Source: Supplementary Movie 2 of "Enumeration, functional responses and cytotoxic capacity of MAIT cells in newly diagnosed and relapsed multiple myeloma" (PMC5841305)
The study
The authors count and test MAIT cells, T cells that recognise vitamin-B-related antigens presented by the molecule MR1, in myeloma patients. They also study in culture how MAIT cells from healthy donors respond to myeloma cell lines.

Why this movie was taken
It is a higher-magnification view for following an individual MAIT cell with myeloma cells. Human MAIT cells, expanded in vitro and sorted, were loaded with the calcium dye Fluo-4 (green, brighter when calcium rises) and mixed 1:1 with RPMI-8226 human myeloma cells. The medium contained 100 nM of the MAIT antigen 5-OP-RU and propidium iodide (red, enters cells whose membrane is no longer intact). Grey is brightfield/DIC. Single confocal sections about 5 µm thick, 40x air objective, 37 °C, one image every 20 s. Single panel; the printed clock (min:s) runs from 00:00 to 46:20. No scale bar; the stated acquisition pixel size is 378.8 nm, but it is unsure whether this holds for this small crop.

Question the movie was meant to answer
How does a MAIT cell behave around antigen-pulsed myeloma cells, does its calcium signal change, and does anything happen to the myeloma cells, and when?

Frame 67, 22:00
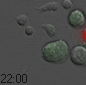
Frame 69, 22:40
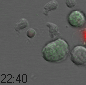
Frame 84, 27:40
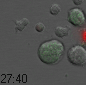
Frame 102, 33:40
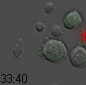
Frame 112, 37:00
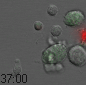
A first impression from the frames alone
The same MAIT cell ignores the intact target but triggers strongly once it is blebbing. Seen: probing at 22:00-26:00 leaves Fluo-4 near baseline, whereas contact after blebbing gives a many-fold rise lasting until about 43:40. Inference: blebbing may change antigen or adhesion presentation, or release ATP or other danger signals that lower the threshold. Dying targets could then recruit further MAIT responses, a positive feedback. A longer or better contact could also explain it.

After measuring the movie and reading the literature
Second MAIT cell fires on a dying target
One MAIT cell that had only brushed a living myeloma cell lit up with calcium about 40 seconds after its body pressed onto that cell as it died, but another MAIT cell had lit up on the same cell while intact, so whether dying made the difference is untested.

The test this claim needs, triggering rate on intact and dying targets at matched contact, cannot be run here. What can be counted in this movie is small: on intact targets 1 of 3 MAIT cells fired, on a blebbing target 1 of 1.

The late rise is real. The second MAIT cell averages 1.8 display units through frames 48-113, then 4.8 at 37:40 and 17-18 at 38:00-38:20, about nine times baseline in the same disc. Background, another MAIT cell and the neighbouring myeloma cell stay flat. The fold is nominal, because over half the sampled baseline pixels show no green. Bright green lasts near the contact to 43:40, but after about 41:20 it cannot safely be assigned to one cell.

The contrast with the intact target is weaker than claimed. Around 17:00, 20:00 and 22:00-26:20 I see thin tips or a glancing edge at the rim, not broad cell-body contact. Then the cell rounds up and sits apart. Contact quality therefore changed along with target state. Contact is scored by eye in one optical section.

Against blebbing as the trigger: a first MAIT cell attached to this same cell at 00:20, when intact, and had fluxed by 01:00. The delay matches the second cell's (soma contact 37:20, bright 38:00) at 20 s sampling. Blebbing began around 33:00 and bleb tips reached the second MAIT cell at 35:20-35:40, yet it stayed flat until soma contact.

Against my own reading: a third MAIT cell lay along the intact upper-right myeloma cell for about 3 min and stayed at baseline, so long contact with an intact cell is not sufficient. The first cell's peak (48.8) includes target green of 12-15, so its match with the second cell's (46.6) is only rough. Brief microvillar contacts can trigger calcium in mouse T cells (abstract).

I still favour ordinary triggering at the first full contact, with variation between cells and targets (about 60%). Blebbing as a facilitator remains possible (18%), as does damage to the MAIT cell itself (14%); no PI is seen in it, which does not exclude early death.

Other movies do not settle it: Movie 1 has at least one onset on an intact target and one ambiguous onset beside a corpse, of 28 inspected.

The paper describes only the first MAIT cell (text and Fig 7). Sequential contacts with calcium are known for mouse CTL (PMC8410835). What is new is one MAIT cell firing on an already blebbing target; its cause is untested.

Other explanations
1. Blebbing lowers the threshold (antigen, adhesion, ATP or other danger signals): about 18%. For: the order of events in MAIT2; 2 of 3 MAIT cells stayed silent on intact targets and 1 of 1 fired on the blebbing one. Against: MAIT1 fired on the same cell when intact; MAIT2 stayed flat for about 4 min beside active blebs and during bleb-tip contact; the top MAIT cell stayed at baseline, which argues against a far-spreading soluble signal.
2. MAIT2 itself is damaged or dying (calcium entry, shrinkage, fragmentation): about 14%. For: small green body, bulbs beside it, two lumps, signal largely gone by about 45:20. Against: the rise follows contact; no PI at its position, 0.04-0.27 in frames 115-130 against 1.0-4.4 in the small PI-marked cell, though early apoptosis excludes PI. Its fragments cannot be told from target blebs.
3. Dye-bearing target material or MAIT1 re-emerging, mistaken for MAIT2: about 6%. Against: the round outline is followed through frames 112-115, and it is brighter than the target. MAIT1 was not followed to the end, so this is not closed.
4. Display or focus artefact: about 2%; controls stay flat.
Rising surface MR1 with time could add to any of these.

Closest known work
Nearest opened: PMC8410835 (passages): mouse OT1 CTL, several CTL hitting one tumour target in sequence, CTL calcium events in 80-85% of contacts, typically within seconds. Same: several killers per target, calcium on contact. Differs: no intact-versus-dying comparison in the passages read.
PMC5841305 (source, passages opened): 40 s attach-to-flux for MAIT1 on the intact target; no second cell.
PMC8222282 (abstract only): brief microvillar contacts can induce calcium in mouse T cells, which goes against my assumption that thin contacts are too slight.
PMC10036606 (abstract only): microvillar contacts stabilised by CD2 allow signalling on model surfaces.
Left as new: a single MAIT cell fluxing on an already blebbing target. Searches on dying cells and ATP/P2X found no direct match, but cover open titles and abstracts only.

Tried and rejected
Automatic DIC segmentation to measure the MAIT2-target gap failed (all frames merged), so contact is scored by eye. Vertical grey profiles were not decisive. Movie 1 onset tracking picked up many dots and debris, so no triggering rate was computed. My first version called the MAIT1 and MAIT2 amplitudes matching and rated ordinary triggering at 75%; after subtracting target green and finding silent MAIT3 I withdrew the match and lowered this to 60%.

